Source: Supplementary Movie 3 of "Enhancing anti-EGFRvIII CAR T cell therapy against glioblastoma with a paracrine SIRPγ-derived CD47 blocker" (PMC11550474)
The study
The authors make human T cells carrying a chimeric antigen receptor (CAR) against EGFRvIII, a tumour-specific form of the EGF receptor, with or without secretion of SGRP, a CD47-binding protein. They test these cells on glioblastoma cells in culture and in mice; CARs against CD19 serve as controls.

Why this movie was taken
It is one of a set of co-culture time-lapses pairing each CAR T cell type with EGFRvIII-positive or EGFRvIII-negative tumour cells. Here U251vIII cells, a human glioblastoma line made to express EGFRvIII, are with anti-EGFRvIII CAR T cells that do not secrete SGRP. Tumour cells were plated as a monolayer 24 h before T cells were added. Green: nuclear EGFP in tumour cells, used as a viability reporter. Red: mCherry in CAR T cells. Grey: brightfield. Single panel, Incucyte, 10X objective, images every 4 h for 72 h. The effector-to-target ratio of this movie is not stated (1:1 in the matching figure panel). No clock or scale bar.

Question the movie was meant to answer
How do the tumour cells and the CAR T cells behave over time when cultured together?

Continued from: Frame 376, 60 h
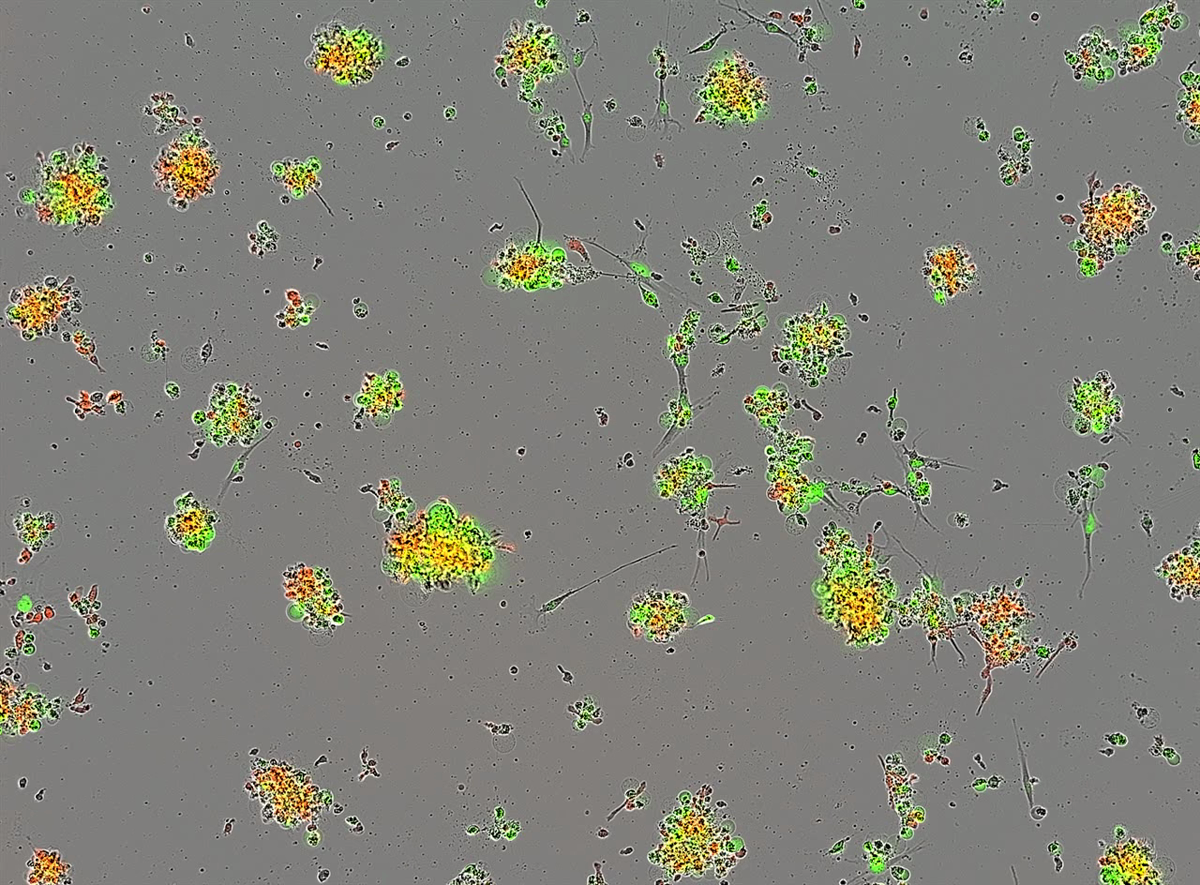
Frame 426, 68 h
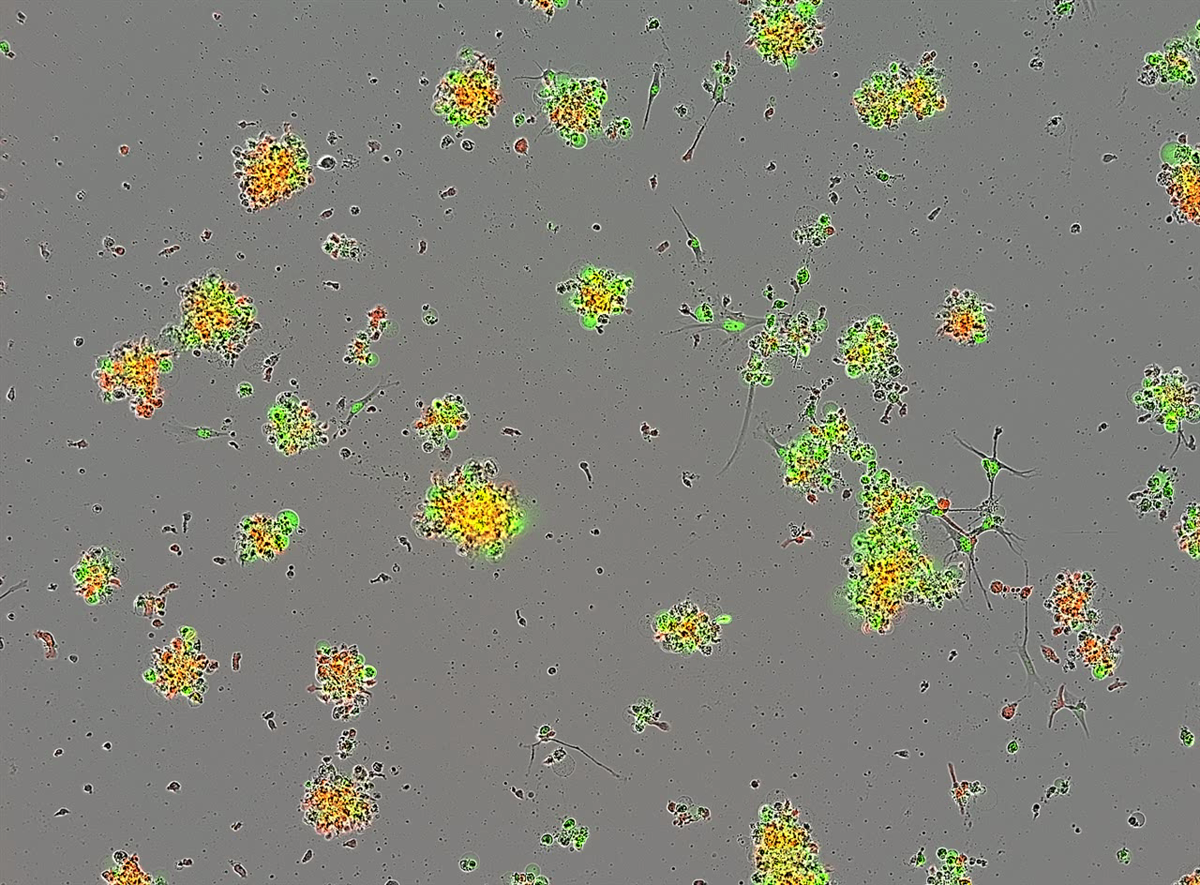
The co-culture has reached a slow stand-off, in which some glioblastoma cells recover or keep a spread shape while T cells stay close. On the left, two cells leave the same aggregate. At 60 h only a faint lamella shows on its near side; by 64 h a spindle cell with an EGFP-positive nucleus reaches out from there, and by 68 h it lies free. A second spindle cell, already spread along the aggregate's lower edge at 60 h, has moved away on the opposite side by 68 h. Both most likely crawled, so sitting in or under a cluster does not always mean death. To the right of the large central mass, branched cells re-extend long processes, correcting my 60 h reading of them as mere remnants. Rounded mCherry-positive cells sit close by, so avoiding contact cannot fully explain survival; low EGFRvIII or waning T-cell function could.

Elsewhere, the migrating spindle cell contracts to a small rounded body by 68 h, with an mCherry-positive cell against it. It keeps EGFP and long branched processes, so this may be early CAR killing or a pause in migration.

Aggregates keep rearranging. A small cluster joins its upper-left neighbour by 64 h and is absorbed by 68 h, while the central masses fuse and an mCherry-rich one beside them breaks away. T-cell division remains unresolved.

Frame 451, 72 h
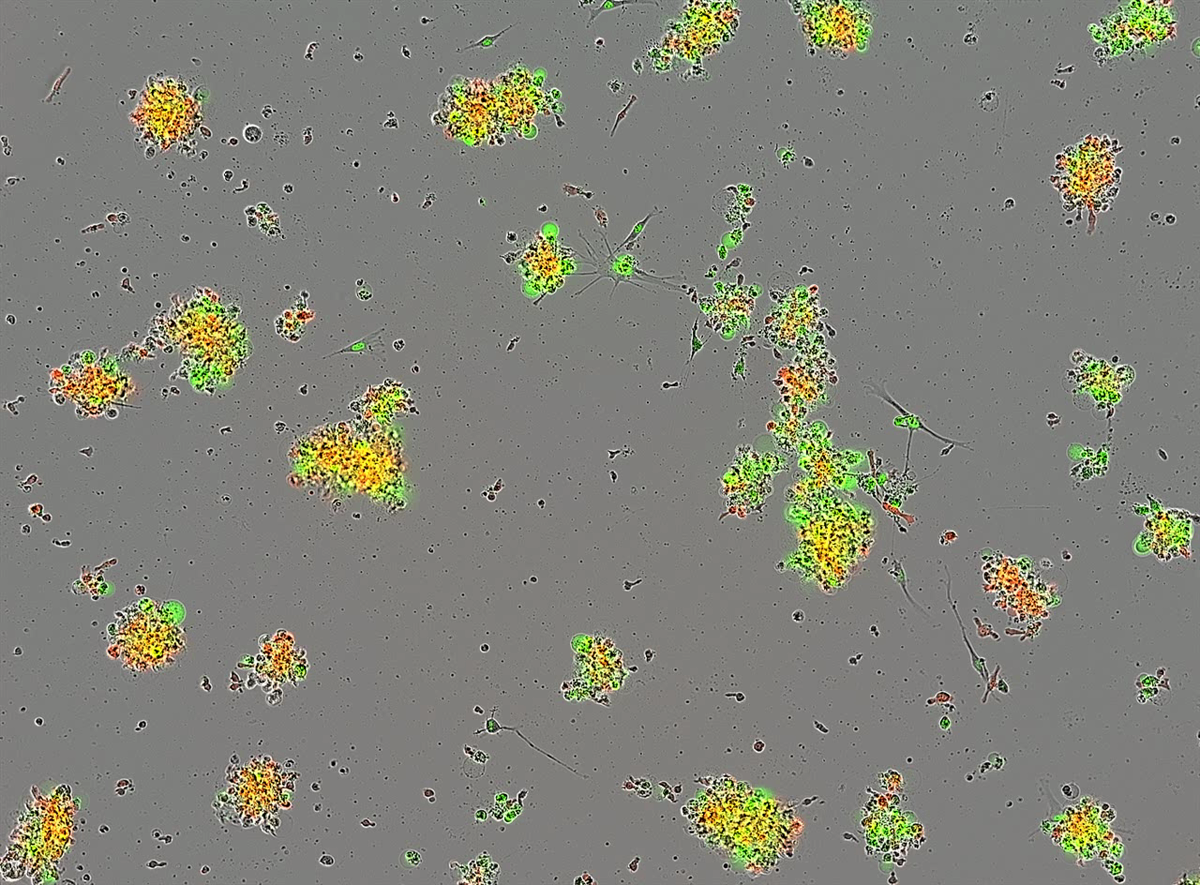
The co-culture ends with most of the glioblastoma layer destroyed but a few adherent cells still resisting. Right of the central chain of aggregates, one cell of the branched group stays spread with bright nuclear EGFP, while its companions shrink into rounded bodies beside mCherry-positive cells. This fits continued CAR killing, so the recovery I noted at 68 h was only partly lasting. Near the upper-centre aggregate, a flat cell draws in to a compact body with thin radiating fibres; that could be early death, loss of adhesion or mitotic rounding. The migrating spindle cell, contracted at 68 h, still holds EGFP and bears short arms and a long process, so it had not been lost.

On the left, the two cells that left one aggregate fare differently. The first is no longer visible: an mCherry-rich aggregate now lies over its place, with a thin straight process jutting from the edge, so it was probably overrun and may be dead. The second has moved further off and stays flat with an oval EGFP-positive nucleus. Nearby, separate aggregates converge into a large elongated mass with a smaller lobe attached, and two upper aggregates also fuse. Cohesion of weakly anchored clusters probably drives this.

EGFP persisting in these masses makes total signal a poor measure of survival, and T-cell division was never resolved.

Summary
Anti-EGFRvIII CAR T cells are designed to bind EGFRvIII on U251vIII glioblastoma cells and kill them, in CAR T cells generally through perforin and granzymes. At 0 h the T cells were small, round and scattered over a nearly confluent tumour layer. By 4 h most had flattened or elongated against it, and by 8–12 h many more tumour cells rounded and blebbed, often with T cells attached. Bare substrate opened by 20–24 h as T cells and dying tumour cells gathered into clusters. The sheet failed by 32 h, and its last connected mesh broke up between 36 and 40 h, probably from killing combined with retraction. From 40 to 72 h the clusters merged into compact, mCherry-rich aggregates, probably through cohesion and contraction. Oval EGFP-positive nuclei fell from about 590 to fewer than 50 by automated count. A few glioblastoma cells stayed spread, re-spread or left aggregates while others collapsed late, so clearance was extensive but incomplete. Nuclear EGFP persisted in collapsed cells and lagged behind injury.

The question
The movie clearly shows the course of behaviour: scattered T cells on a living layer (0 h), T-cell spreading and early tumour damage (4–12 h), clustering and layer breakdown (24–40 h), then aggregates with rare adherent survivors (48–72 h). T cells remained active late, since elongated mCherry-positive cells projected from aggregates at 52 and 60 h. Alone it cannot show that killing depends on the CAR, but the companion movies support this. With CD19 CAR T cells the same tumour line grew to a closed sheet (about 650 to 770 nuclei), so little of the loss here is likely to be spontaneous. EGFRvIII-negative U251 cells also grew with the SGRP-secreting form of this CAR T cell, without aggregates. The EGFRvIII-negative companion for this exact CAR could not be used, because its file as supplied matches another companion. The mCherry-positive area rose about twelvefold here and did not rise in either control, so the increase probably follows target recognition. It still cannot establish T-cell division, since expression and packing could contribute. Total EGFP cannot measure survival accurately.

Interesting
First, aggregates may shelter living tumour cells. One cell moved out of an aggregate between 48 and 56 h but was gone by 60 h. Two spindle cells left another by 68 h, and at 72 h one was still flat while the other had probably been overrun. Confidence is moderate, because 4 h intervals leave their origin uncertain. Faster confocal imaging with a caspase reporter and a dead-cell dye, then replating sorted aggregate cells, would test this.

Second, some survivors persisted despite nearby T cells, and the branched group right of centre shrank, re-extended and was partly lost between 60 and 72 h. Low EGFRvIII, waning T-cell function or sublethal injury could explain this. Survival is clear but its cause is not. Staining survivors for EGFRvIII and challenging them with fresh CAR T cells would separate these.

Third, swollen spheres with diffuse EGFP appeared around clusters by 32 h. One, on an isolated corpse, swelled and gained faint EGFP from 40 to 48 h, then lost it by 56 h while its rim stayed. Nuclear leakage may therefore precede plasma-membrane leakage by hours. CAR T granzyme B can open membranes by cleaving gasdermin E [PMC10725489], but secondary necrosis could look the same. Confidence is low, as this is one example. Nuclear-envelope and membrane-integrity reporters, with gasdermin or caspase blockade, would test this.

